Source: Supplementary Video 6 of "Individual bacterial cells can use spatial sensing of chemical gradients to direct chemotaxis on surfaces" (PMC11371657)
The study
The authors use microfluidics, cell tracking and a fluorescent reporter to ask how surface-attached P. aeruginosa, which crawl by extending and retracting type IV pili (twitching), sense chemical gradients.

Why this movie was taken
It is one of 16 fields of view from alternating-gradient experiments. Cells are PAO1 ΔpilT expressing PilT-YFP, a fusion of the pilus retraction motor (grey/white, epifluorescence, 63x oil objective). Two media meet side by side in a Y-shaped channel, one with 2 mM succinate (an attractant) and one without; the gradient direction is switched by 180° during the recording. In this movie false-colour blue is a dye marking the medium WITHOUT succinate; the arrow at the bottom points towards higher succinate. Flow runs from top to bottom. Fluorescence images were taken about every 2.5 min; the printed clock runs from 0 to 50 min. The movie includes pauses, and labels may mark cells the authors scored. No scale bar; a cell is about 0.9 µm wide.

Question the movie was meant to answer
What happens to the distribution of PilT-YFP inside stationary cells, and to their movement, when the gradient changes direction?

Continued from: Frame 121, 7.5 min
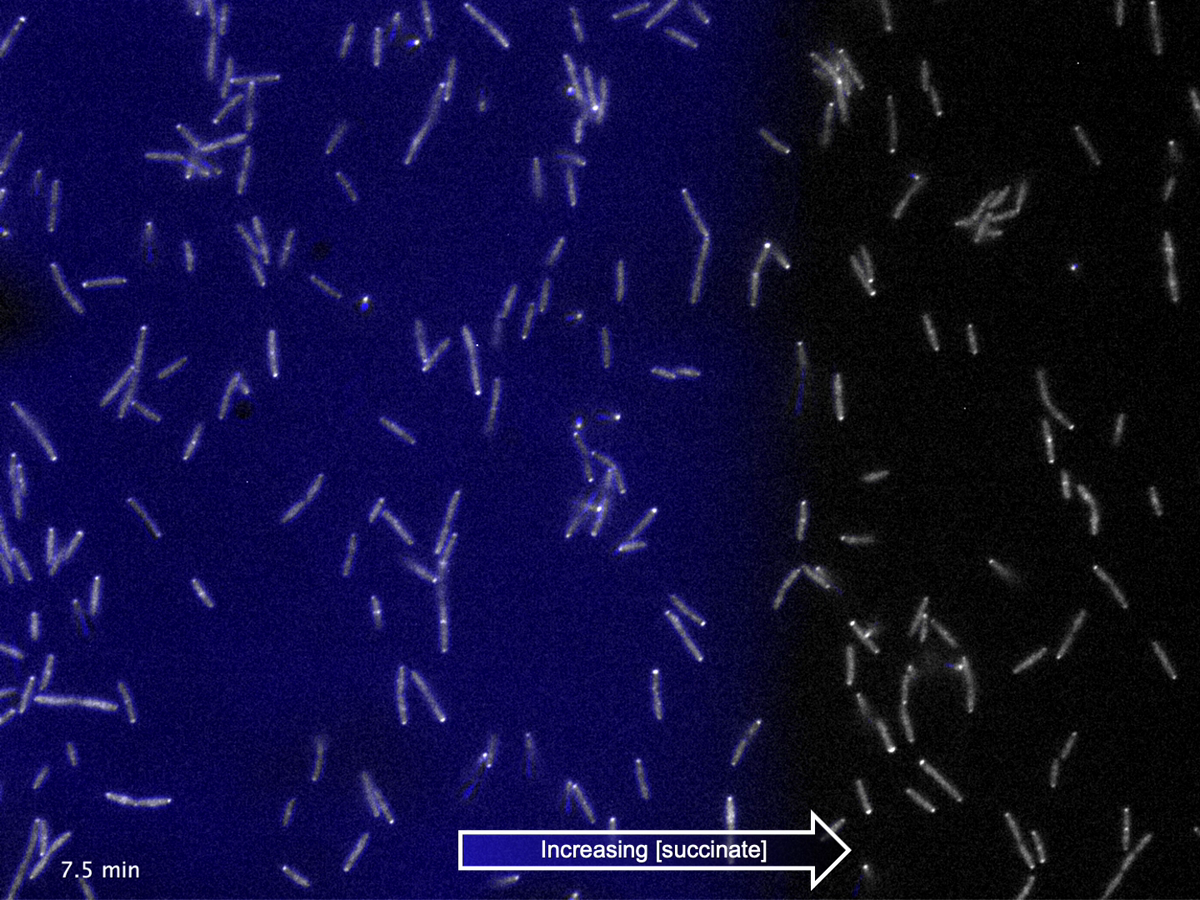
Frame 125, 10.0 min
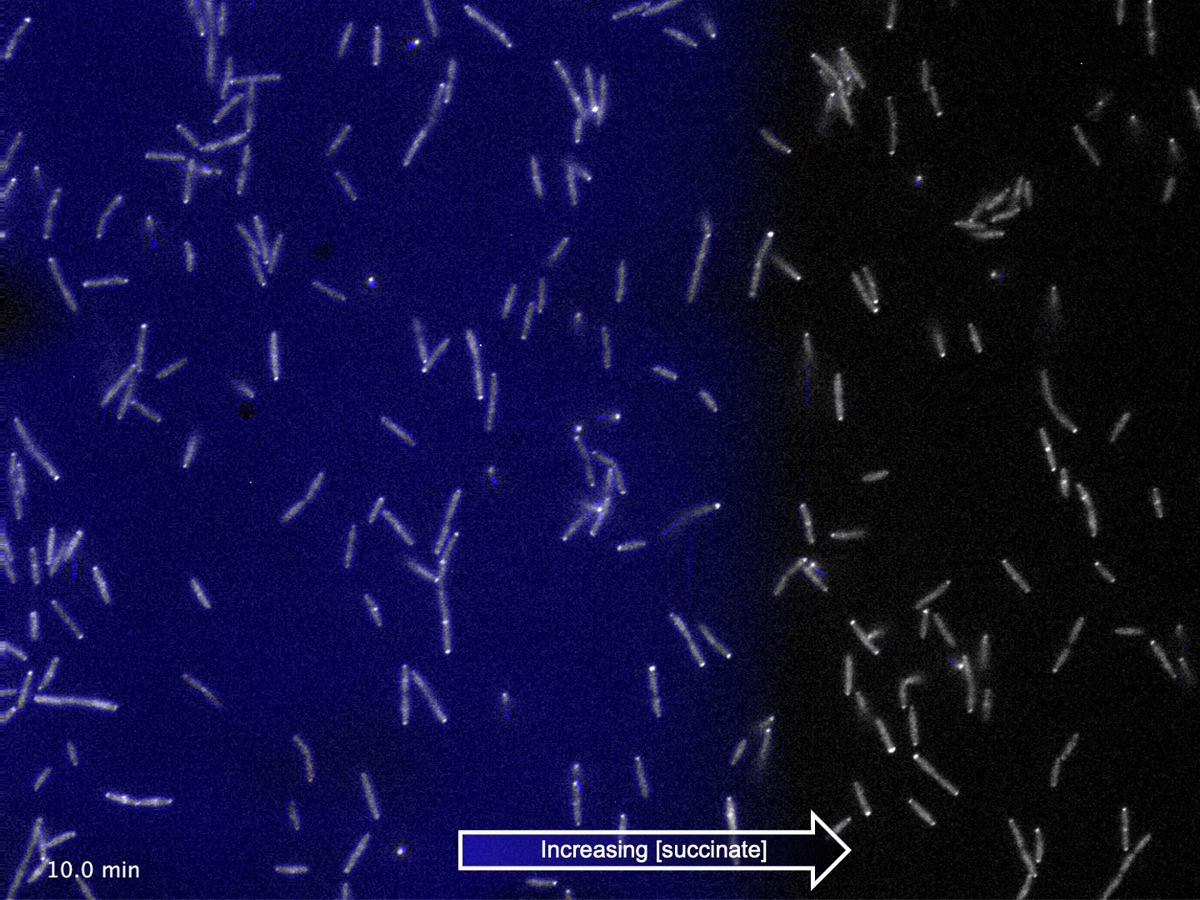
Division and twitching are together spreading the cells. On the succinate-poor side, the two angled segments have become separate short rods, supporting the division reading; one has moved downstream and toward succinate, its PilT-bright pole in front.

The clearest crawler is a short rod lying beside a longer one near the boundary. It has advanced about a cell length along its own axis, toward succinate and downstream, PilT-bright pole leading, while its neighbour hardly moved. Retraction at that pole is likely, though flow could have helped.

The formerly kinked rod has straightened and edged upstream again, and the neighbour touching it has moved off bright pole first, so that kink was probably mechanical.

The candidate polarity switch is now weaker: that rod has pivoted and shows PilT spots at both poles and mid-cell, as a cell preparing to divide might. The gradient keeps its first direction, so these moves remain baseline behaviour.

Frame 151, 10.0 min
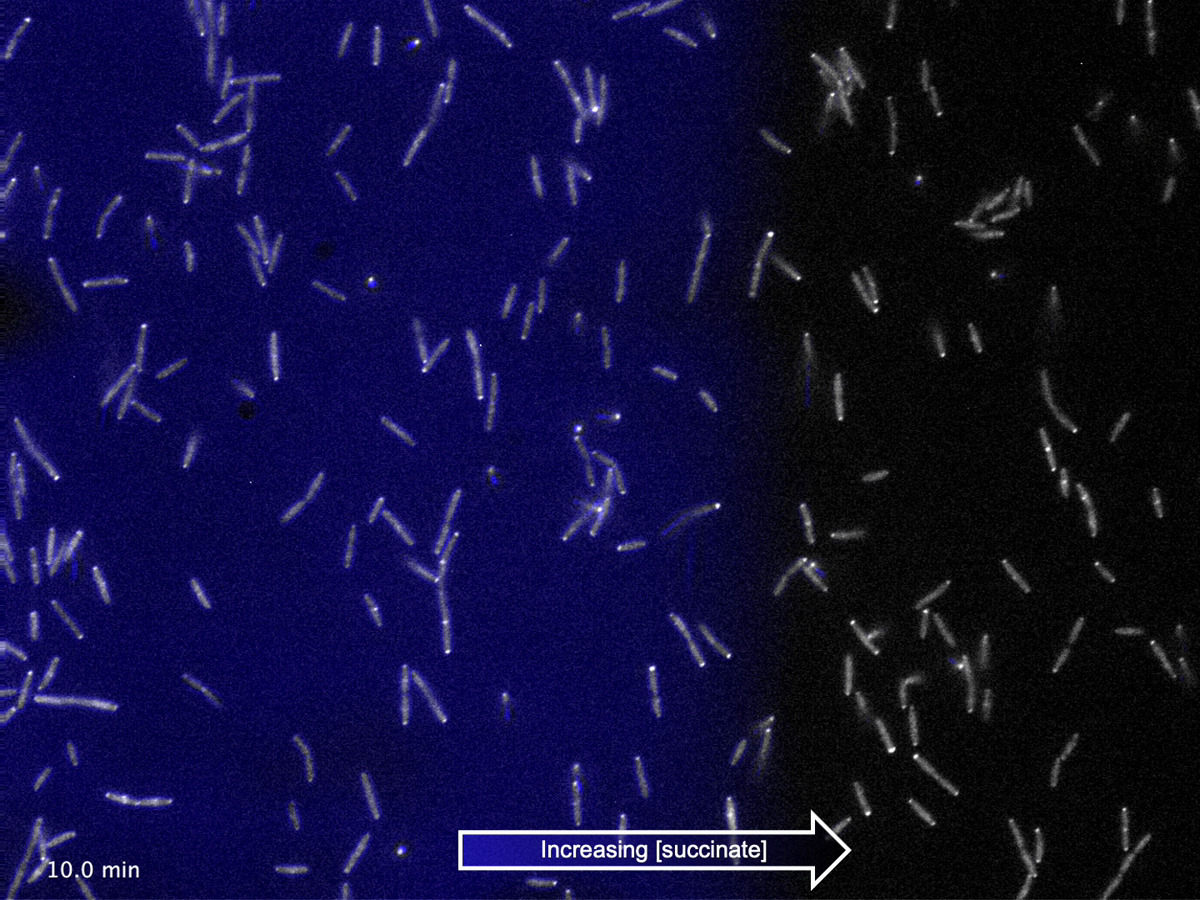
The bacteria have had no further time to act: the clock still reads 10.0 min, and every rod and PilT-YFP spot stays in place. The image is being held, so this stillness says nothing about twitching or polarity, and the gradient keeps its first direction.

The rods that split in the succinate-free stream show that cells there can still complete division, so lack of succinate has not simply shut them down. They may be finishing a cycle already under way, or the medium may contain other nutrients.

The recent moves toward succinate also remain weak evidence of chemotaxis. They involve only a few rods, whose headings partly follow their existing orientation and the flow. A directional bias would have to emerge across many cells, or as a reversal in the same cells once the gradient flips.

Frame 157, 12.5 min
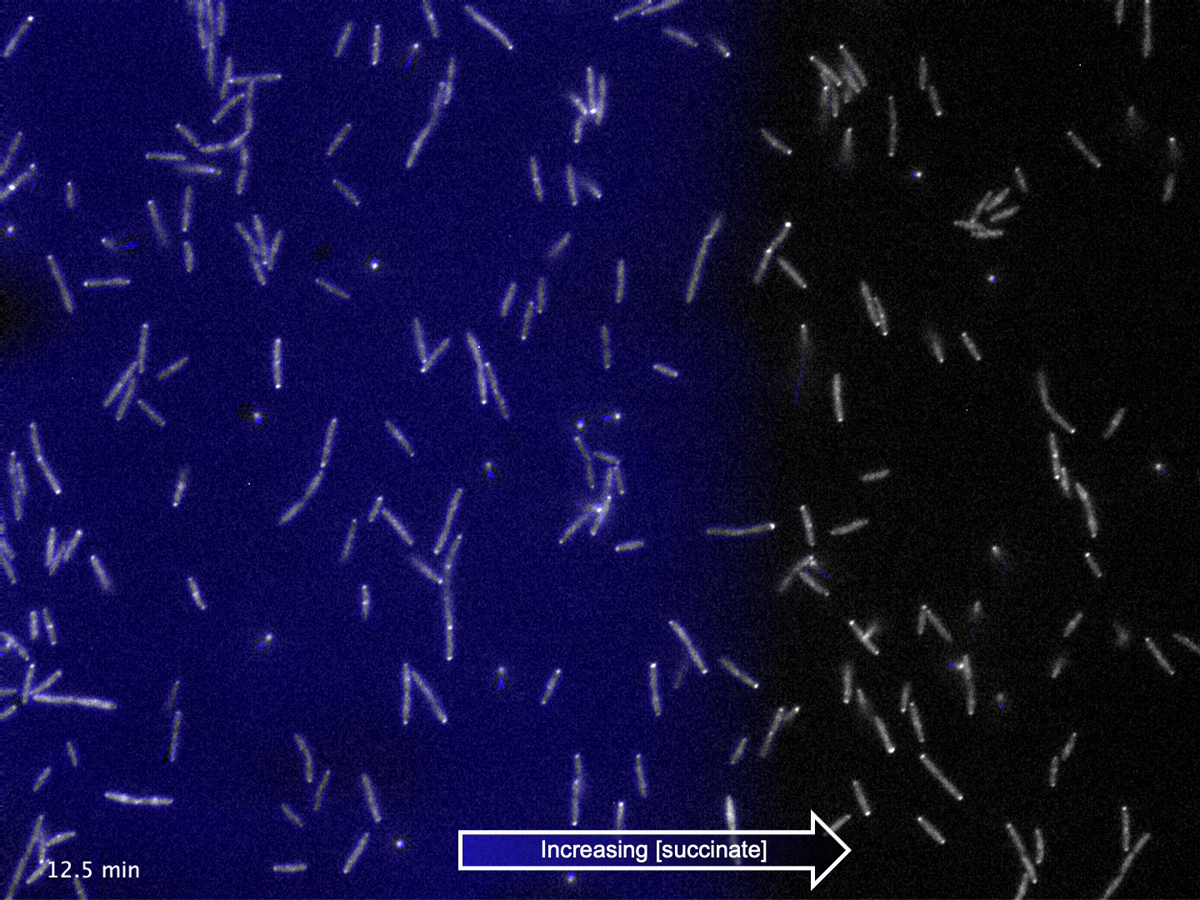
One rod near the boundary now gives the best example so far of movement up the gradient. Its PilT-bright pole has gone most of a cell length toward succinate, mainly across the flow, with the body trailing. Flow alone would not carry it that way, so retraction at that pole is likely. Its rear had been lifted off the glass, which probably reduced the drag; brief detachment and re-landing cannot be excluded.

The short rod that earlier crawled away from its longer neighbour has advanced almost another cell length, downstream and toward succinate, with the same pole bright and leading. The formerly kinked rod again edged upstream while swinging toward succinate. In these cells, PilT polarity and heading persist together, yet many equally polarised rods stayed put.

In the succinate-rich stream, a paired rod has separated into two, completing division, while several other rods vanished, probably detached. The gradient keeps its first direction.

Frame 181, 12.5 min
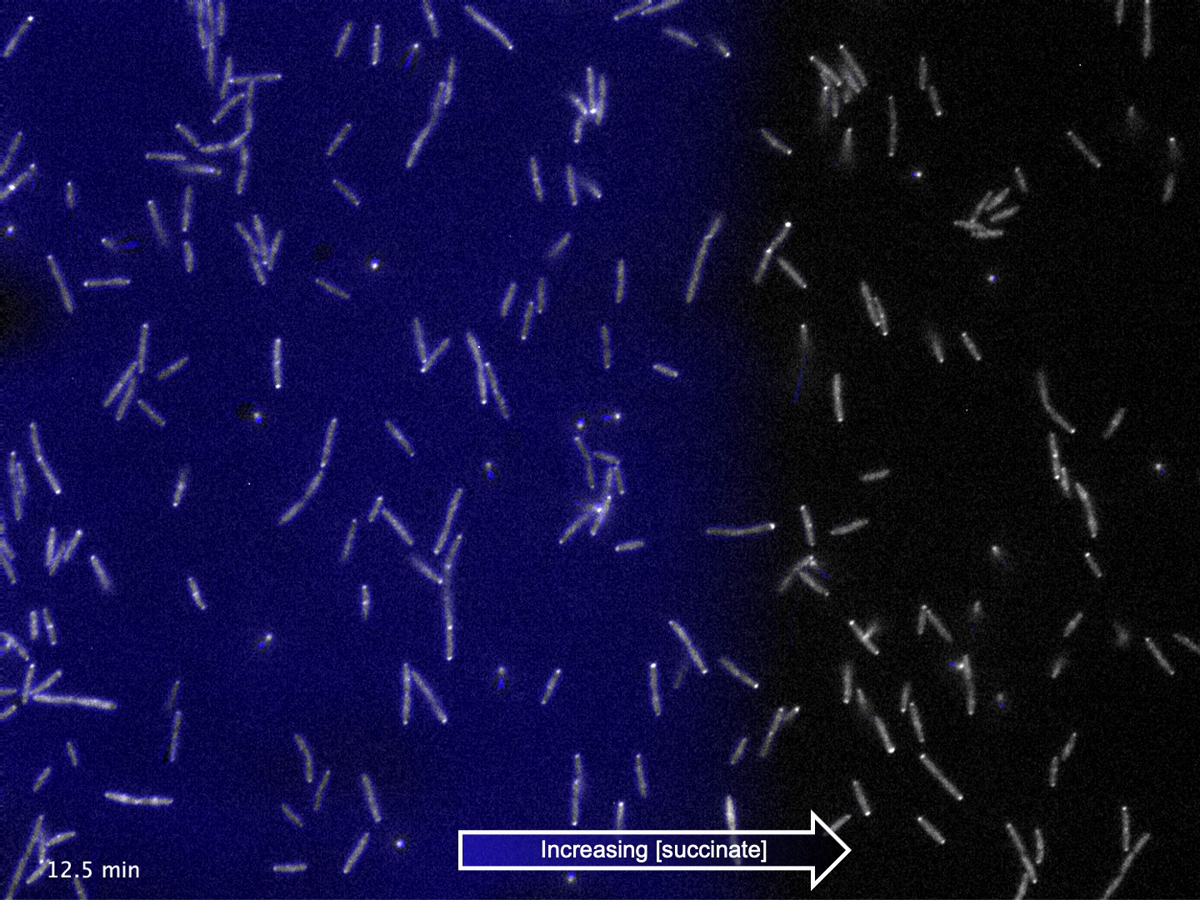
The bacteria have had no further time to act: the clock still reads 12.5 min, and every rod and PilT-YFP spot stays in place. The image is being held, so this stillness says nothing about twitching or polarity, and the gradient keeps its first direction.

The rod that moved up the gradient now lies across the stream boundary, almost parallel to the gradient, with its PilT-bright pole toward succinate. Its two poles should therefore experience close to the largest succinate difference available, making it an informative cell to follow after the switch. Rods lying the same way deep in the succinate-free stream offer a rough comparison with little gradient.

My earlier "narrow band" should be softened: succinate is small and probably diffuses at least as fast as the dye, so its gradient may reach further into both streams than the dye edge suggests.

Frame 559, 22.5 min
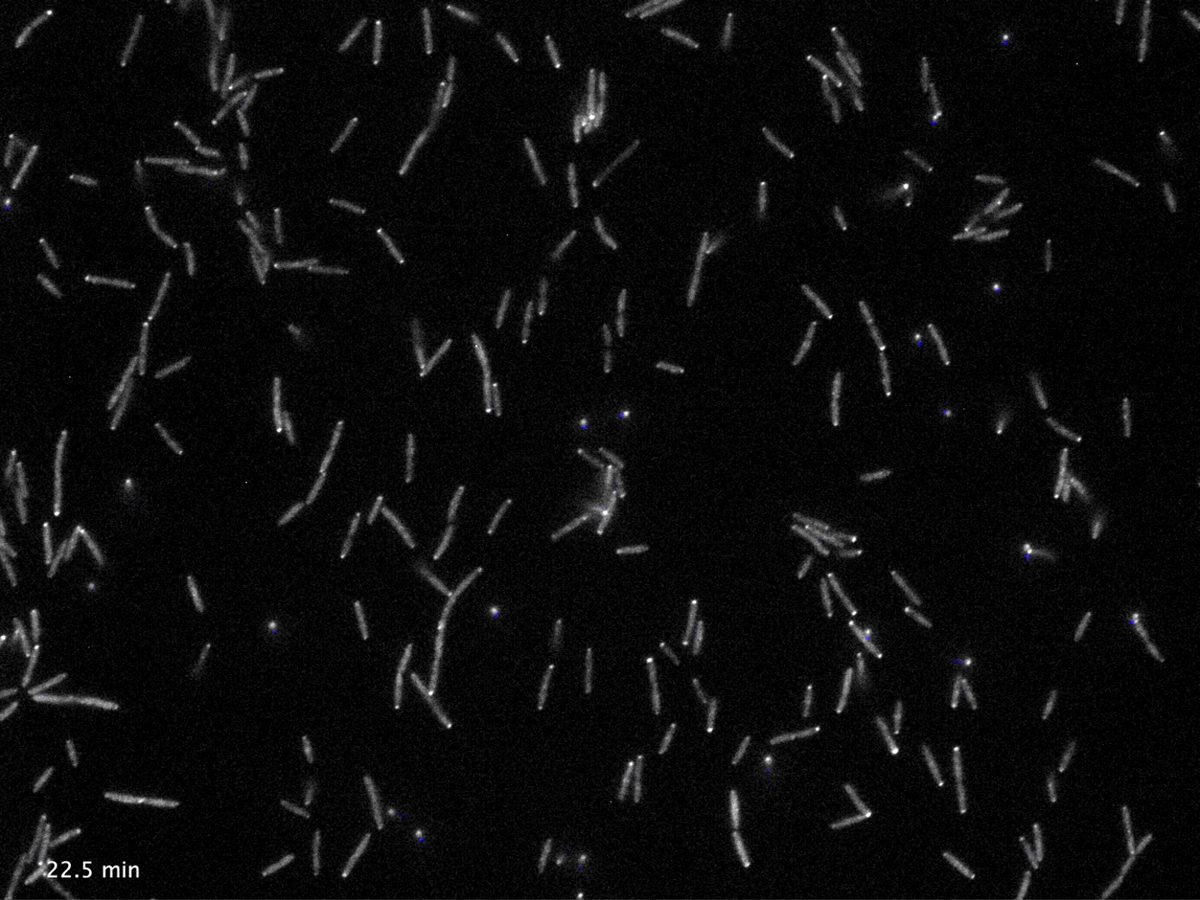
The bacteria are now leaving their first gradient. The dye-marked boundary was still in place at 20.0 min, but by 22.5 min no succinate-free medium is visible. The cells are probably between gradients, bathed in succinate-containing medium, although the missing dye signal alone cannot prove that. The new gradient has not yet appeared, so this image cannot show a response to it.

Before the changeover, the rod lying across the boundary kept crawling toward succinate, PilT-bright pole leading, for roughly another cell length. It ran into other rods and bent, so contact probably slowed and steered it; a mid-cell spot at 20 min and two shorter rods now suggest it was also dividing. In the former succinate-rich stream, another bent rod separated into daughters.

At 20.0 min the authors mark the 13 cells they count as repolarising in this field: six start nonpolar, five bipolar and two unipolar. Eleven are scored correct, presumably for PilT gathering at the pole facing the new succinate side, and two incorrect. Most events should therefore be PilT building up at one pole or being lost from one of two; only two would be full pole-to-pole switches. The verdicts must rest on later images.

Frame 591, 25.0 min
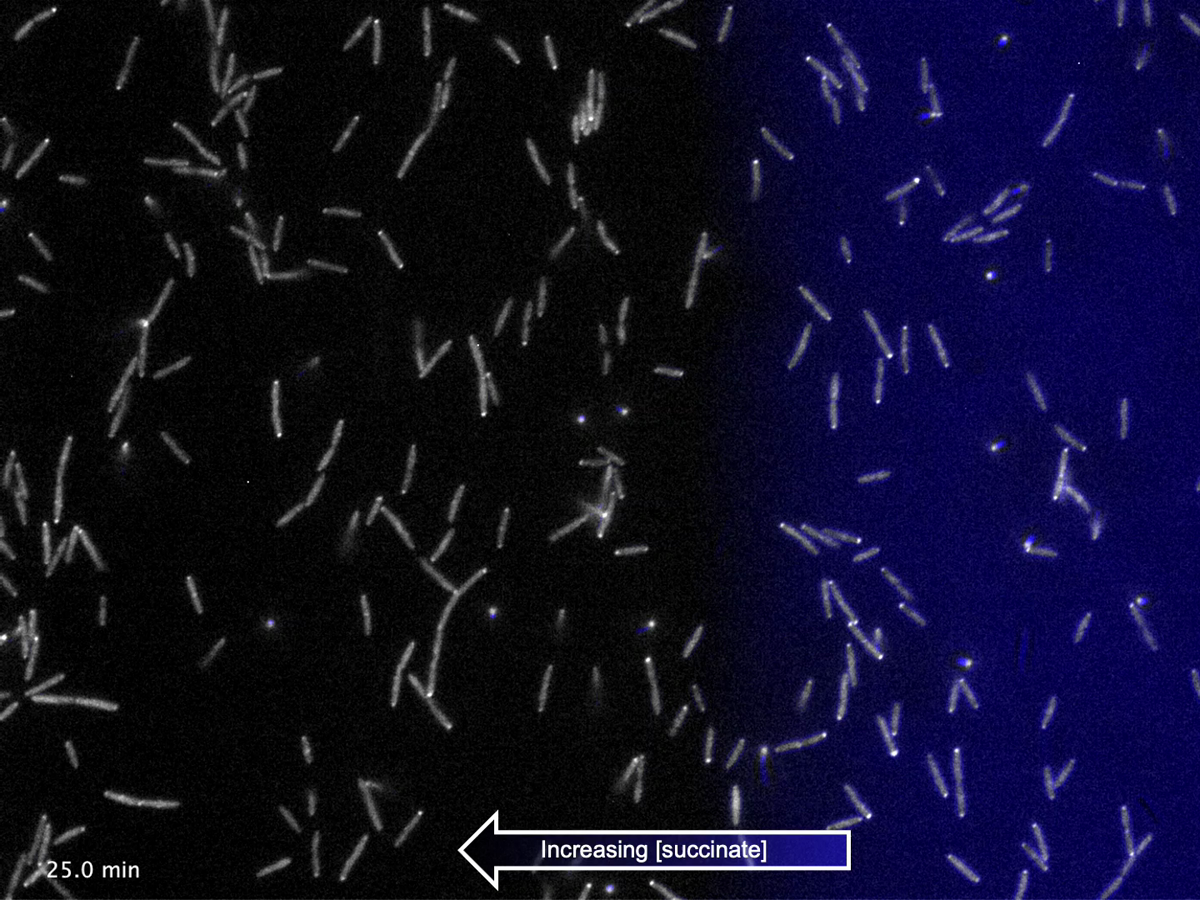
The bacteria now face the reversed gradient: succinate-free medium has replaced the rich stream on the opposite side, so the formerly starved side gains succinate and the other loses it. Cells in the two streams have therefore also felt opposite changes over time, which complicates any comparison of leading versus trailing poles.

No collective PilT switch is visible yet. Most stationary rods keep the same spots as at 22.5 min, including V-shaped pairs in the new succinate-free stream. Just inside that stream, two neighbouring rods have edged about a quarter of a cell length upstream and toward the new succinate side, each with a bright pole in front. Flow opposes that motion, so pilus retraction is likely, but one rod's leading pole was already bright before, so this is not a reversal. A nearby cluster has loosened, with one rod shifting toward succinate and a short one moving away from it. These bacteria probably need more time to relocate PilT.

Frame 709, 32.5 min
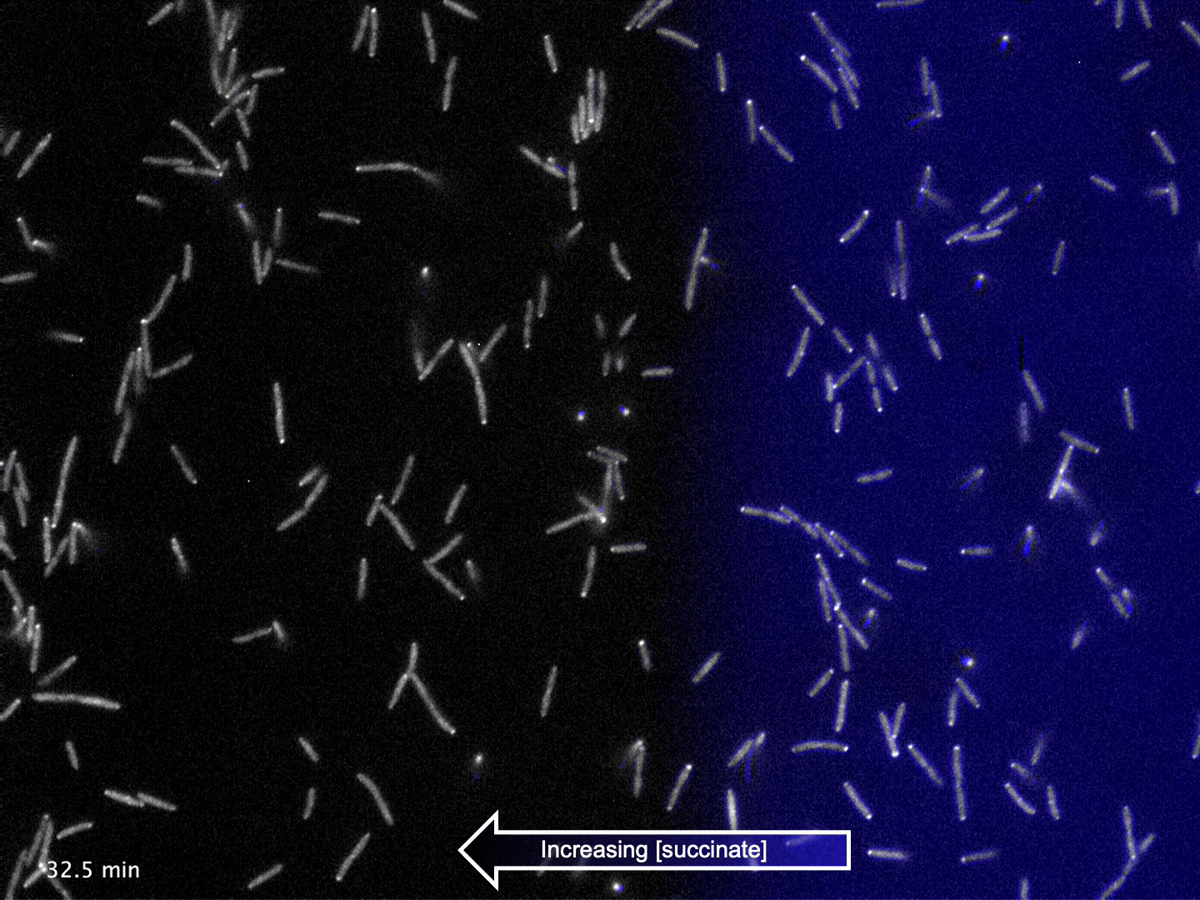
Within 2.5 min of the new gradient appearing, PilT has changed ends in a cell that stayed put. Just inside the new succinate-rich stream, a short marked rod kept its bright spot on the pole facing the old succinate side from 10 to 25 min. By 27.5 min the opposite pole was the brighter, with the rod's centre and axis almost unchanged. By 30 min it had crept 1.3 µm, a third of its length, toward succinate, new bright pole first. A half-turn between images could mimic this, but is unlikely.

Other marked cells polarise from different starts. In the succinate-free stream, three initially nonpolar rods in one cluster gain spots at the pole facing succinate, and a bipolar rod loses its opposite spot. Among rods lying along the gradient, about 28% are now clearly brighter up-gradient and 13% down-gradient, against 22% and 31% at 22.5 to 25 min.

Movement is more mixed. The two rods at the stream edge keep crawling toward succinate, the front one by nearly a cell length and the second about half as far, with bright poles that already pointed that way. Deep in the succinate-rich stream, a rod scored incorrect has moved about 2.5 µm away from succinate. Rods also divided in both streams, and a long chain there has gone, probably detached.

